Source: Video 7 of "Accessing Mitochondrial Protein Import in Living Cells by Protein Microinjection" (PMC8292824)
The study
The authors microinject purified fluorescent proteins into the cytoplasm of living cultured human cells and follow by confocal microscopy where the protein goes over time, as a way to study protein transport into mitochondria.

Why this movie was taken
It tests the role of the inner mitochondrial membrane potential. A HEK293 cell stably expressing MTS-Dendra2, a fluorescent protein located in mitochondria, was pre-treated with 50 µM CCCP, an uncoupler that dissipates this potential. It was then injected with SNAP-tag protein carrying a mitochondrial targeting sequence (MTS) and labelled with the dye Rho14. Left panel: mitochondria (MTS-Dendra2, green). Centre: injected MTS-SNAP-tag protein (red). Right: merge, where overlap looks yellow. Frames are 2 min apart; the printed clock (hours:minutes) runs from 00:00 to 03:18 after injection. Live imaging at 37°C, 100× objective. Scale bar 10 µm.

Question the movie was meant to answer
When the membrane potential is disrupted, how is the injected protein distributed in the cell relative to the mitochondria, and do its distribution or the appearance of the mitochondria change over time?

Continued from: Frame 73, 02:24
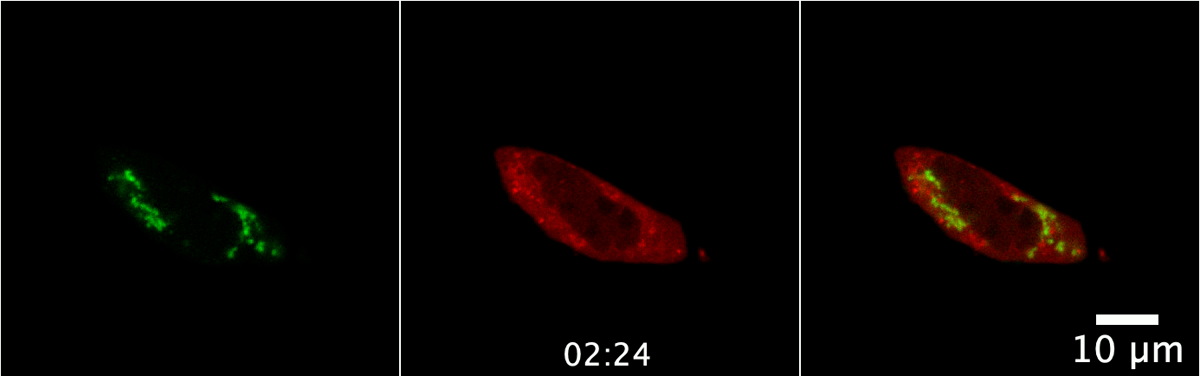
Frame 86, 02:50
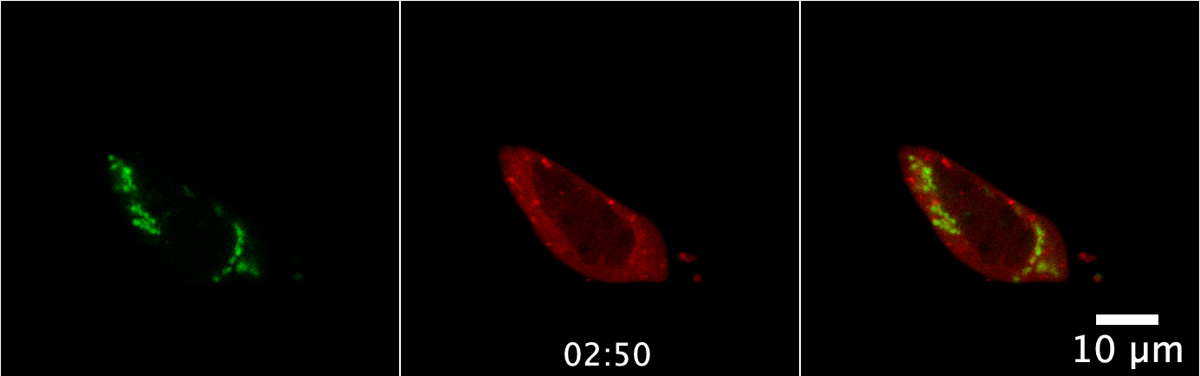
The cell keeps pulling in its blunt end, apparently leaving pieces of itself behind. That end retreats about 3 µm, mostly gradually, and squares off into a corner while the gap to the outlying bodies grows. By 02:34 one of these bodies shows a spot of MTS-Dendra2, which is still there at 02:50. It therefore probably contains a mitochondrion as well as cytosolic MTS-SNAP-tag, so a remnant of the retracted process now looks likelier than a simple ruffle or bleb. A thin tether outside the focal plane could still link it to the cell.

The mitochondria at the blunt end draw into a single-file arc along the nuclear edge, while the outer clump turns hazy by 02:50, perhaps leaving focus. At the opposite pole they form two clusters, one extending toward the tip. Separate pieces remain visible, so there is no clear re-fusion.

The SNAP-tag stays diffuse without outlining mitochondria, consistent with a sustained import block. Its puncta fluctuate between about 10 and 20 per section as the plane shifts, but stay well above the handful seen in the first quarter hour. They lie mostly near the cell edge and between mitochondria, so the accumulation persists even though it is no longer clearly growing.

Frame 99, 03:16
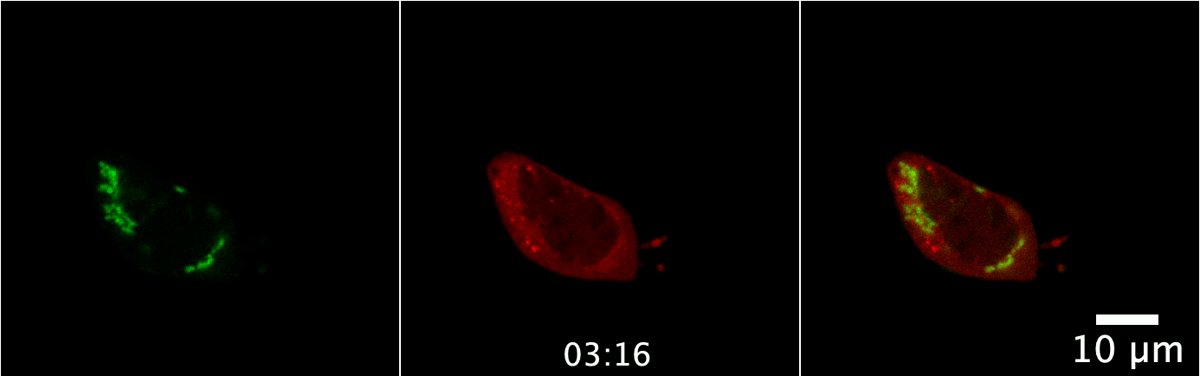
The cell shortens and rounds up, and its outlying fragments now look tethered to it. The blunt end retreats about 4–5 µm while the opposite pole shifts about 2 µm the same way, so some of this is whole-cell movement or drift. The outlying bodies keep pace, and by 03:16 a thin beaded strand of MTS-SNAP-tag nearly bridges the gap, as a retraction fibre would. This supports the out-of-plane tether I suspected and makes complete shedding less likely. A cytosol-filled patch about 4 µm across shows off the flank at 02:52–02:54 and then vanishes, probably a ruffle or bleb joined out of plane.

The outer MTS-Dendra2 clump at the blunt end returns at 02:58 and is gone again by 03:04, so its haze at 02:50 was probably a focus effect. The arc of mitochondria still hugs the nucleus. At the other pole, the two clusters pack into denser, knotted groups, too crowded to tell contact from fusion.

SNAP-tag puncta gather among and beside these mitochondria without outlining them, and a dark, vacuole-like compartment appears at the tip. The precursor is still cytosolic after more than three hours, long after an untreated cell of the same study had filled its mitochondria, so import appears persistently blocked.

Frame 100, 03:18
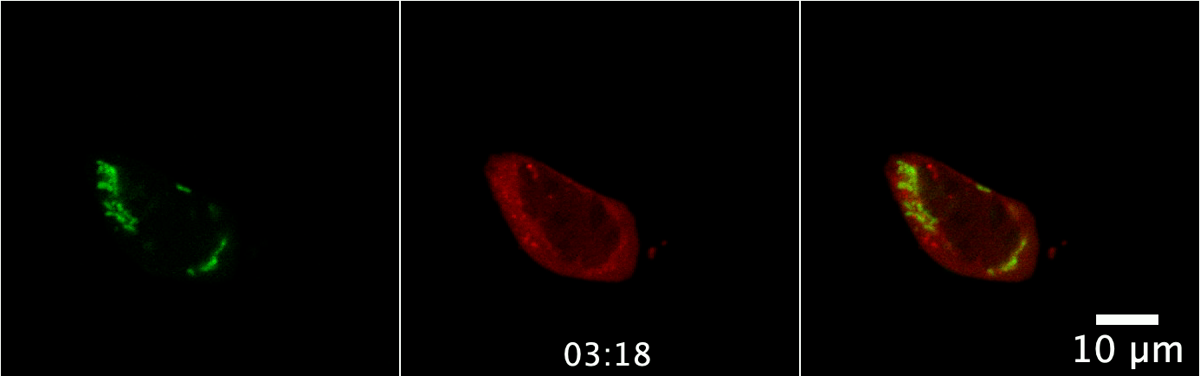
The MTS-SNAP-tag remains cytosolic at the end of the movie, 3 h 18 min after injection. It surrounds the MTS-Dendra2 mitochondria and fills gaps in their clusters without clearly taking on their pattern, so this precursor shows no efficient import. Loss of the potential that draws the MTS inward explains this best, but ATP depletion could also stall the import motor. Mitochondria still hold Dendra2 and the cell still retains SNAP-tag, so the block does not reflect gross rupture of either.

The mitochondria remain short pieces, resolved as separate rods and dots in the cluster beside the nucleus, with no recovery of a network. They have regrouped during the movie, but were already separate from the start.

The blunt end's corner rounds off, consistent with cortical tension. The beaded strand is no longer visible and only two dim bodies remain, so my tether idea rests on a brief view; it may have left focus, retracted or snapped. The dark compartment at the tip also disappears, probably through focus.

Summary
Matrix-bound precursors normally pass through TOM and TIM23, with the inner-membrane potential drawing the positively charged MTS inward. CCCP collapses that potential. From 00:00 to 03:18, the injected MTS-SNAP-tag stayed mainly cytosolic and weaker in the nucleus. At 00:00–00:06 it left many mitochondria as rimmed holes; around 00:10–00:24 it was about a tenth brighter over them than beside them, then about 5–7%. SNAP-tag puncta rose from about 4 per section in the first 20 minutes to 13 by 02:00 and about 15 thereafter, mostly avoiding mitochondria.

MTS-Dendra2, presumably imported before treatment, stayed in mitochondria that were already separate spheres at 00:00. Many became short, elongated pieces from 00:06. They later clustered beside the nucleus, without a clear return to a network.

The cell made transient protrusions, then lost its long process, mostly between 00:50 and 01:58, shortening from about 65–70 µm to 30 µm by 03:18. Adhesion loss with continuing cortical contraction probably explains this. Focus changes exaggerated some losses, including the apparent breaks in the process.

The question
The injected protein remained diffuse in the cytosol around the mitochondria, with no more than a faint excess over them; 00:00, 00:50, 01:58 and 03:18 show this. Yellow in the merge mostly marks Dendra2 against surrounding cytosolic signal, so it is not evidence of import. The study's other HEK293 movies set the scale. In an untreated cell, the same protein is about 20% brighter over mitochondria by 40 minutes and nearly 40% by 70 minutes. SNAP-tag without an MTS stays about 10% dimmer over them for over three hours. Protein distribution here changed little apart from the faint early excess, puncta and dimming. Mitochondria changed from spheres to short pieces (00:00 versus 00:06–00:10), then clustered (01:58, 03:18).

The movie answers the distribution question clearly, but the mitochondrial-appearance question only partly because focus shifts. It does not prove that potential loss itself causes the block: this is one cell, potential was not measured, ATP depletion could contribute, and weak import could hide beneath cytosolic signal.

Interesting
1. The mitochondria go from spheres to short elongated pieces within 6–10 minutes, just as SNAP-tag changes from leaving holes to a faint excess over them. Uncoupling or swelling may have eased slightly, letting precursor bind or a trace enter, although a new focal plane, cell thickness or Dendra2 bleed-through could contribute. Confidence is low to moderate. Z-stacks with a potential dye such as TMRM, a bleed-through control, and a protease-protection or surface-binding test would help.

2. The SNAP-tag stays weaker in the nucleus for over three hours, falling from about 0.65 to 0.5 of the cytosolic level. SNAP-tag without the MTS fills the nucleus slightly more brightly than the cytosol, and MTS-SNAP-tag is also low in the nucleus of the untreated cell. The MTS therefore probably retains the protein in the cytosol, through chaperones, membranes or oligomers, whether or not import is blocked. I am fairly confident of the MTS dependence, but not of the partner. FRAP and chaperone inhibition would separate these.

3. SNAP-tag puncta build up between mitochondria while the cytosolic signal falls by about a third. Only 6–11% of puncta overlapped mitochondria around 01:36–02:50, although mitochondria covered nearly a third of the cytoplasm, so I am confident they are not mitochondrial. Stalled precursor may be aggregating or entering endolysosomes. SNAP-tag without an MTS kept its brightness over the same number of frames, but bleaching cannot be excluded because light doses may differ. LAMP1, p62 and Hsp70 markers, proteasome or lysosome inhibitors, and a bleaching control would help.

